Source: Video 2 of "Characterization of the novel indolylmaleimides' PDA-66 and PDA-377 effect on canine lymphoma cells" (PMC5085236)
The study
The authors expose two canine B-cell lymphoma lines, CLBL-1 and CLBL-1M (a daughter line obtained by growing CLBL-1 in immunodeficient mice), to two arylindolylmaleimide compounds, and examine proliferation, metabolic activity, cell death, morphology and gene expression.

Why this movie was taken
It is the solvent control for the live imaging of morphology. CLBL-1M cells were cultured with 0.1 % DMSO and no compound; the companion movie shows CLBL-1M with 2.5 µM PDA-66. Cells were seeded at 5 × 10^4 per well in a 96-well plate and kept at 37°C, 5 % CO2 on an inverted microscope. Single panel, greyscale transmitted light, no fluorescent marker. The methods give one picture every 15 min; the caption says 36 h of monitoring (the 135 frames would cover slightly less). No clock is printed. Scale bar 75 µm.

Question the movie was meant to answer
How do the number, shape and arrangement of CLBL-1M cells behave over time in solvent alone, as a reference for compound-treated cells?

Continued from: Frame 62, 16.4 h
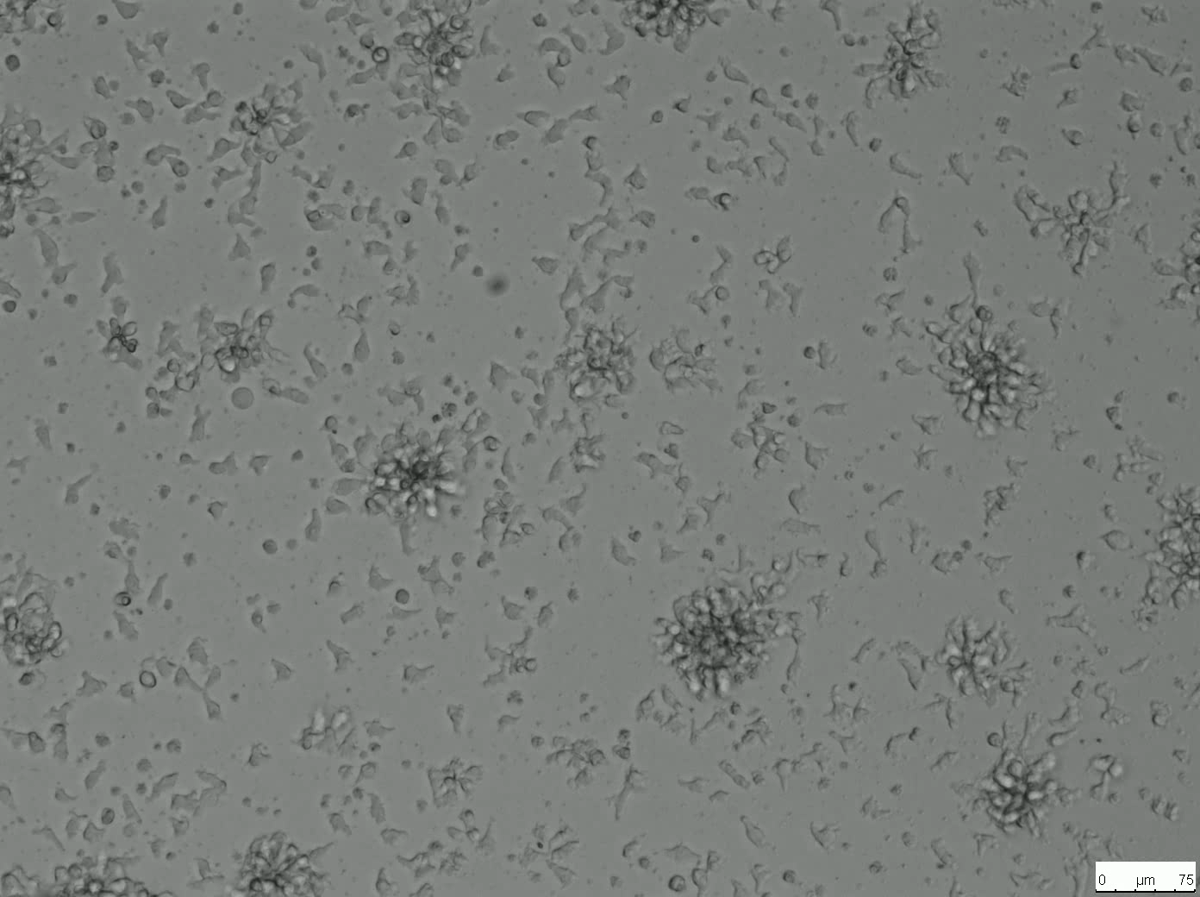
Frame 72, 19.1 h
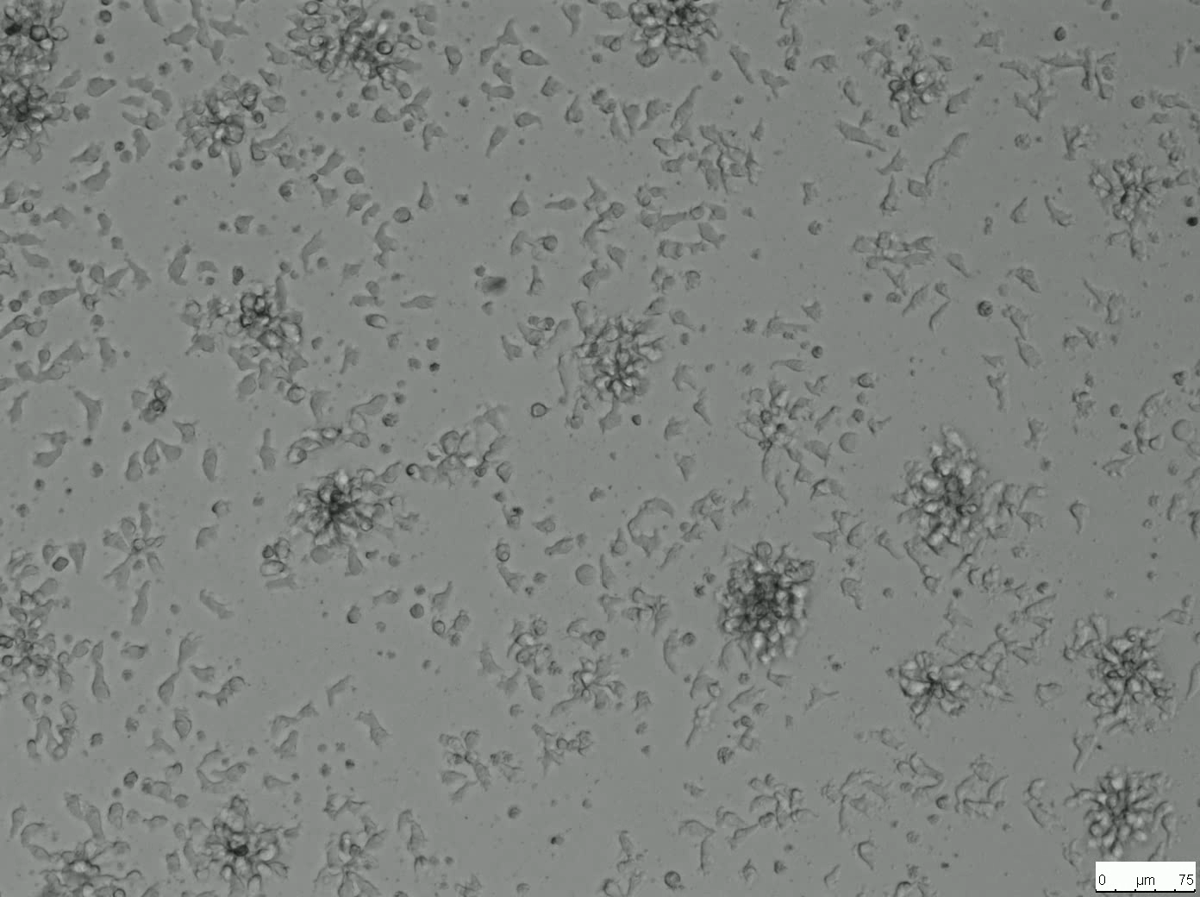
Among the large CLBL-1M clusters, coarsening slows even though they keep moving: closeness alone does not make them fuse. The right-hand cluster travels about 80 µm down and left between 16.9 and 17.2 h, continues left until 17.7 h, then turns back down and right. That brings it much closer to the mass formed by fusion at 15 h, their centres going from about 285 to 160 µm apart, yet open ground remains. Rim cells probably have to meet and hold before the cores can be drawn together.

The fused mass stays whole while stretching lengthwise around 17.2-17.7 h, broadening by 18.5 h and tightening again, as expected of a cohesive, contractile aggregate. The smaller lower-right rosette spreads to roughly 90 µm, then by 19.1 h is a little core with stragglers, so it has probably shed cells. Upper left, two neighbouring rosettes give way to one cluster by 16.9 h, probably a merger.

Polarised single cells persist and some divide: at upper left, a sphere seen at 18.3-18.5 h is a pair of small cells by 18.8 h. No death wave appears.

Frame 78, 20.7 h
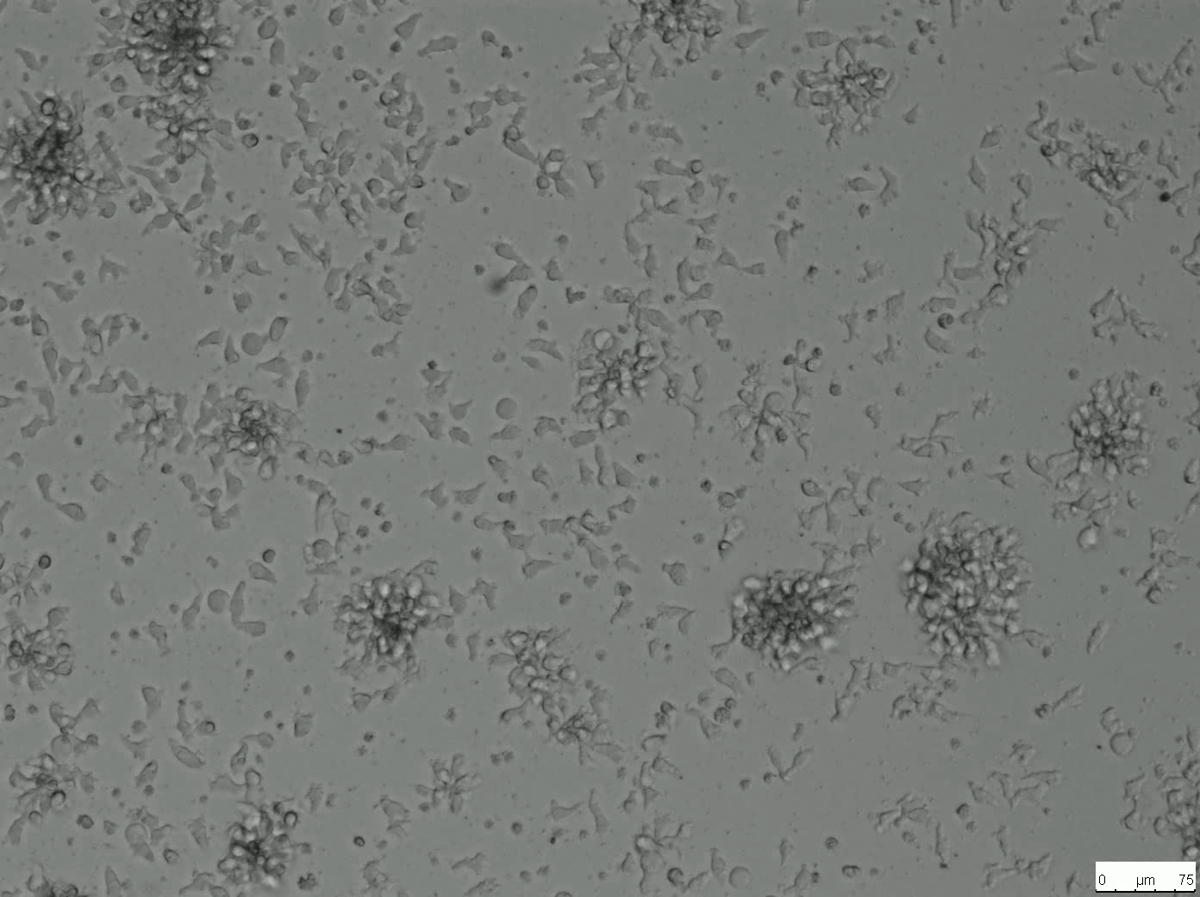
The CLBL-1M clusters resume coarsening, so the slowdown I described at 19.1 h was only a pause. The right-hand cluster does not join the large mass beside it but captures the small rosette below. The two close on each other by 20.1 h, form one elongated body by 20.4 h and round into a mass about 100 µm across by 20.7 h. The rosette's looser cells were probably easier for rim cells to grip and reel in than a compact core. Meanwhile the large mass, its centre now only about 130 µm away, stays separate, again showing that proximity is not enough.

At the far upper left, two touching clusters also become one by about 19.6 h. The left-of-centre cluster drops roughly 85 µm and returns within half an hour, whereas one near the right margin climbs about 180 µm overall, so some clusters move with more persistence than I suggested earlier.

Polarised single cells remain plentiful, and division helps supply them: a sphere on the left at 19.9 h is a tight pair of smaller cells at 20.1 h. No wave of fragmentation appears in solvent.

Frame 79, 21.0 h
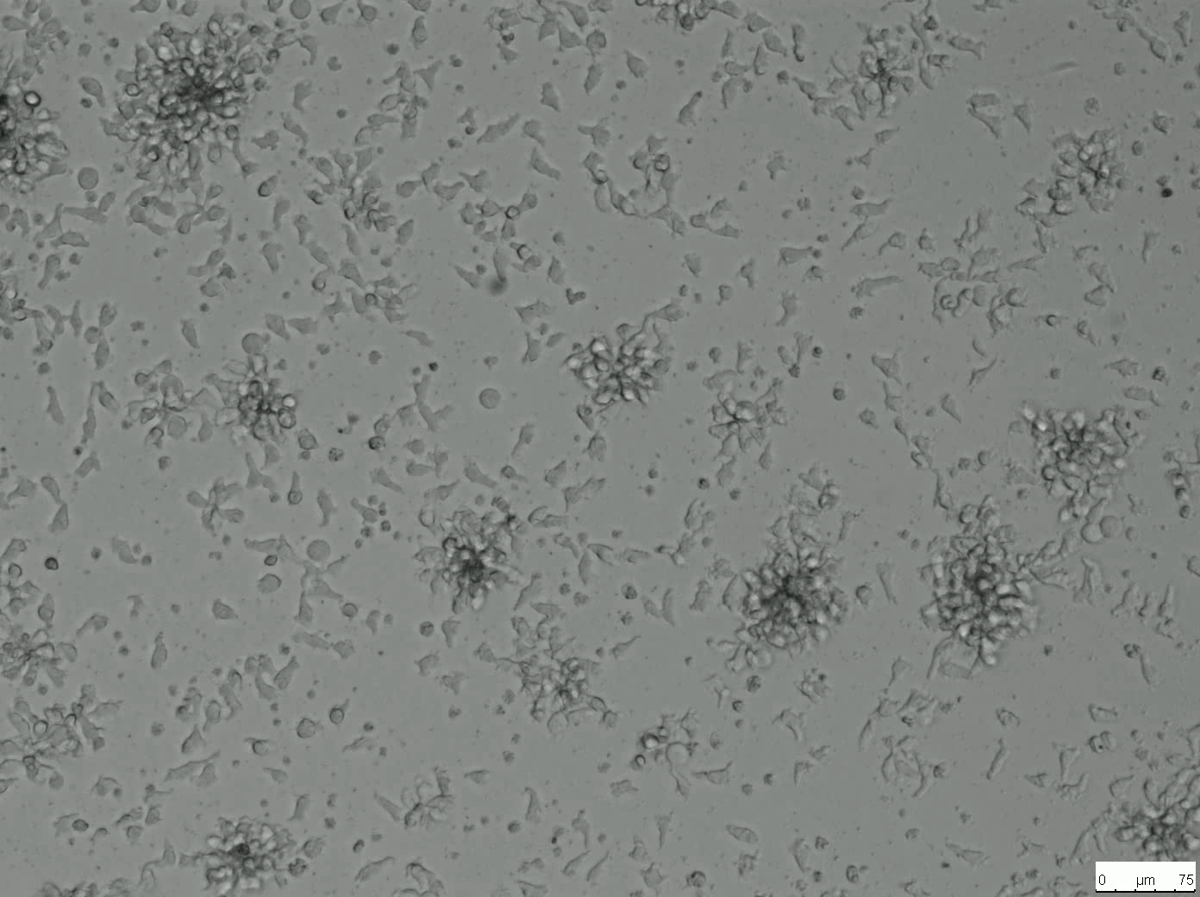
The CLBL-1M clusters keep recruiting cells and rearranging independently. The large upper-left aggregate advances about 45 µm downward and takes in most of the loose rosette beneath it, broadening while elongated cells still fringe its lower rim. Its far-left neighbour shifts the opposite way. The left-of-centre cluster makes the longest move, about 80 µm up and to the right, roughly 5 µm/min, probably by collective rim traction.

The right-hand mass stretches lengthwise, with polarised cells strung from its upper edge and toward the right-margin cluster. These strands could become bridges, but both large neighbours stay separate from it. The central rosette compacts, while an upper-right group disperses, so small assemblies remain reversible.

One large pale sphere above the left pair of rosettes stays put as adjacent cells reshape. That fits mitotic rounding, in which a cell retracts and stops crawling; spheres like it have repeatedly given way to paired daughters, although this one has not yet divided. No wave of fragmentation appears in solvent.

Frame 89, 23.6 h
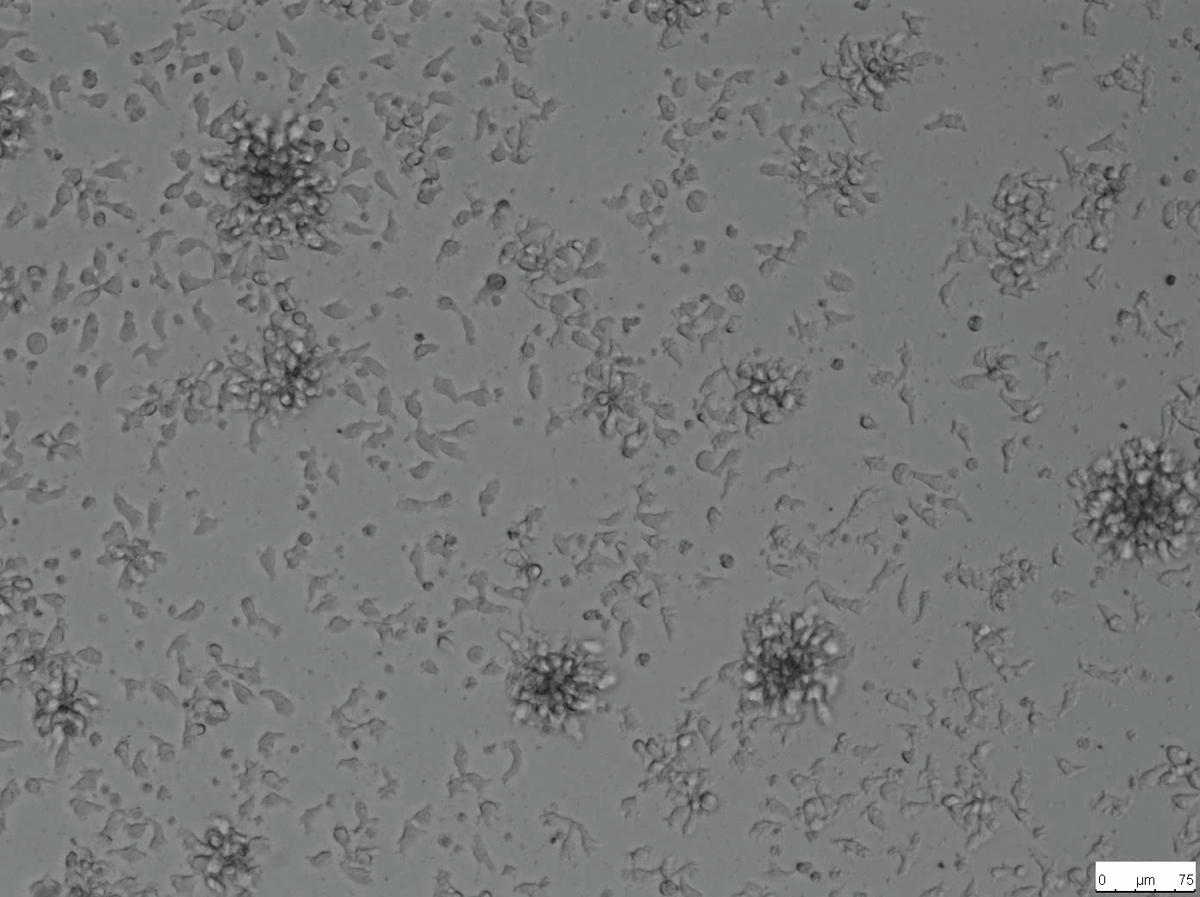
The CLBL-1M clusters make their largest fusion yet, and the strands of polarised cells noted at 21.0 h may have helped seed it. The right-hand mass and the right-margin cluster are linked by a bridge of cells as early as 21.2 h; both move right and the bridge thins at 21.5 h, then holds, and by 22.0 h they form one body, partly beyond the field edge by 22.3 h. By 23.6 h it has climbed back and rounded to roughly 100 µm, little wider than either partner, so cells have probably heaped into more layers, though some shedding is possible.

The left-of-centre cluster absorbs the loose rosette below by 21.8 h and tightens. It then stays within about 120 µm, centre to centre, of the large mass to its right from 22.8 to 23.4 h, but they separate to about 175 µm without joining. Contact that holds, rather than nearness, still appears to decide fusion.

The central rosette loosens while its right-hand neighbour compacts, so small groups remain reversible. Polarised single cells persist and keep dividing: one sphere becomes a pair by 21.2 h and another splits by 22.3 h. No death wave follows in solvent.

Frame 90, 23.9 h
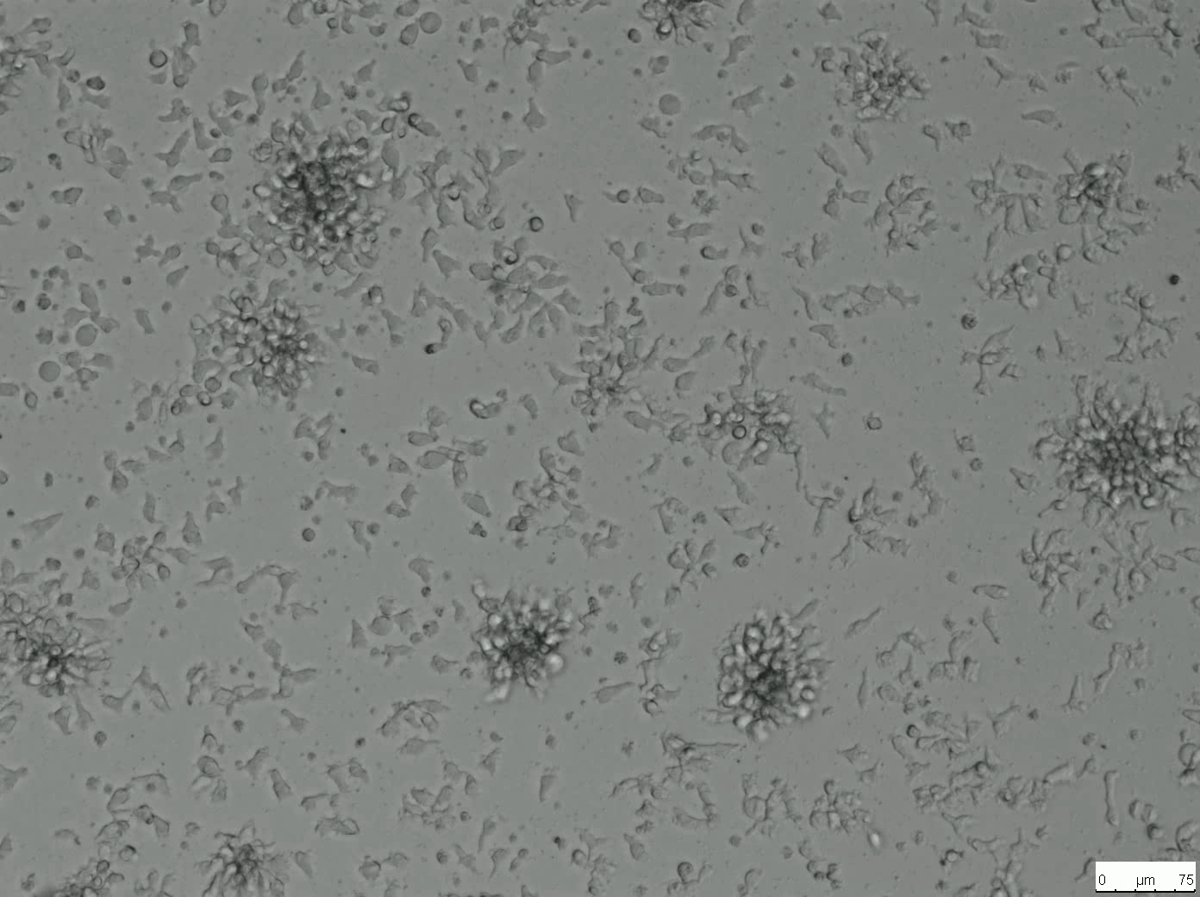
The CLBL-1M aggregates are again exchanging cells with the loose population, and the large fused mass at the right margin shows that its cohesion is not fixed. In 15 minutes it climbs about 40 µm and broadens from a tight heap to a flatter, fringed body. Loose groups now lie under its former lower rim, so it has probably left cells behind, which supports the shedding I suggested at 23.6 h. Rim traction seems briefly to outweigh contraction.

At upper right, the elongated aggregate breaks into looser groups while its neighbour gains a denser core, perhaps by taking some of its cells. On the left, the straggling cluster pulls in its side tail and becomes a rounder rosette, and two lower-left groups now form one body, probably a merger.

The two lower-centre masses remain apart, about 185 µm between centres, and the loose rosette between them disperses. Single cells stay polarised, apart from a few large smooth spheres, including two at far left, that are probably rounded for mitosis. Widespread fragmentation is absent in solvent.

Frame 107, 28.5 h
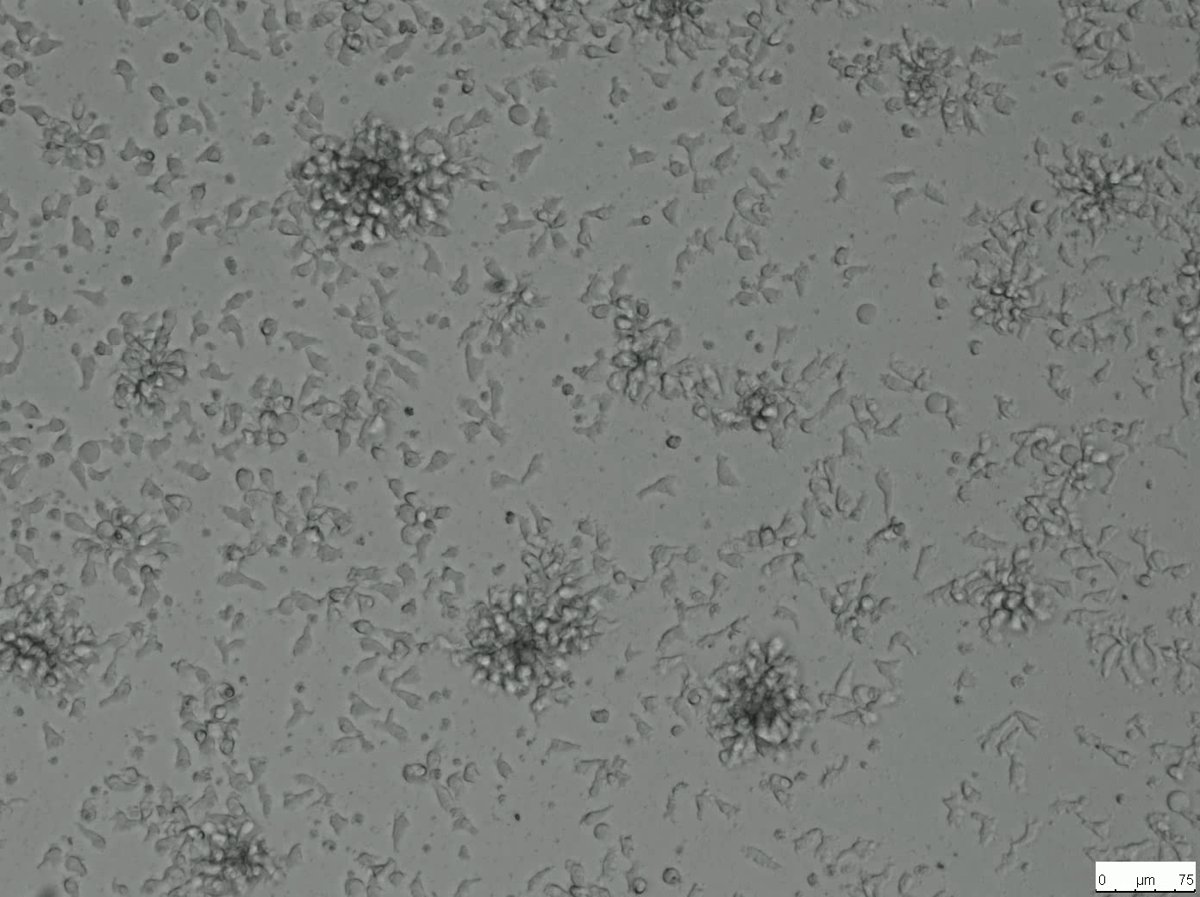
The CLBL-1M clusters keep coarsening by fusion and recruitment, but the mergers leave cells behind. At upper left, the large aggregate and the rosette below it join by 24.7 h. At 25.5 h a tail still hangs from the mass, with a loose sheet of cells beyond it; by 25.8 h the tail has been pulled in and the sheet is breaking up. The mass then moves up and right, ending about 130 µm wide. Its contractile, cohesive core probably reels in firmly held cells while weakly attached ones crawl free. To its lower left, a rosette assembled from loose cells since about 25 h persists by turns tight and frayed.

The lower-centre left mass grows mainly by capturing a loose group above it. It comes within roughly 140 µm of its neighbour at 25.5 h, yet they separate again. The right-margin mass leaves the field, so its disappearance is not evidence of dispersal or death.

Single cells remain abundant and polarised, especially on the left, and division replenishes them: spheres become pairs at 25.0, 25.8, 26.9 and 28.5 h, among others. The area covered by cells, flat until about 10 h, is now roughly half as large again. No death wave appears.

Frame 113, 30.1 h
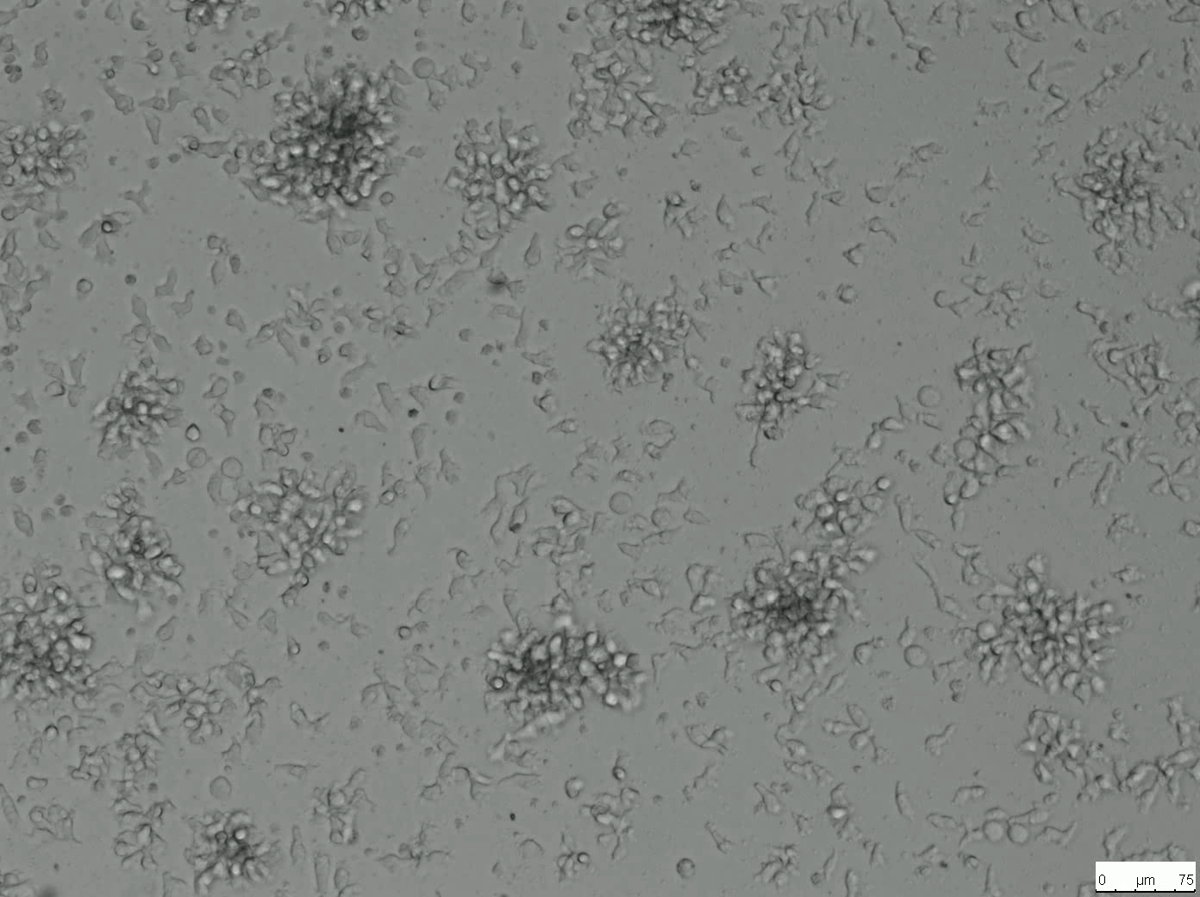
The CLBL-1M cells go on recruiting and dividing, as loose, polarised cells gather into several mid-sized rosettes. The lower-right rosette takes in the loose group above it by about 29 h and reaches roughly 110 µm. New rosettes consolidate beside the upper-left aggregate and at left of centre, both mostly after 29.6 h. The ground between them looks emptier at 30.1 h mainly because the focus has shifted and flat cells lose contrast. At the centre, the bridge between two groups breaks by 29.0 h and each then compacts separately, so weak contacts can lose out to two competing cores.

The two lower-centre masses close to about 150 µm at 29.3 h, then part again to about 190 µm. The left one stretches into a bar; the right one climbs and meets a group that formed above it, probably through rim cells gripping these looser neighbours.

Mitosis is visible among loose cells: one sphere becomes a pair between 29.3 and 29.6 h, another between 29.6 and 29.8 h. Two touching spheres near the lower right are nearly full mitotic size, so they are more likely two rounded neighbours than new daughters. Solvent still causes no wave of fragmentation.

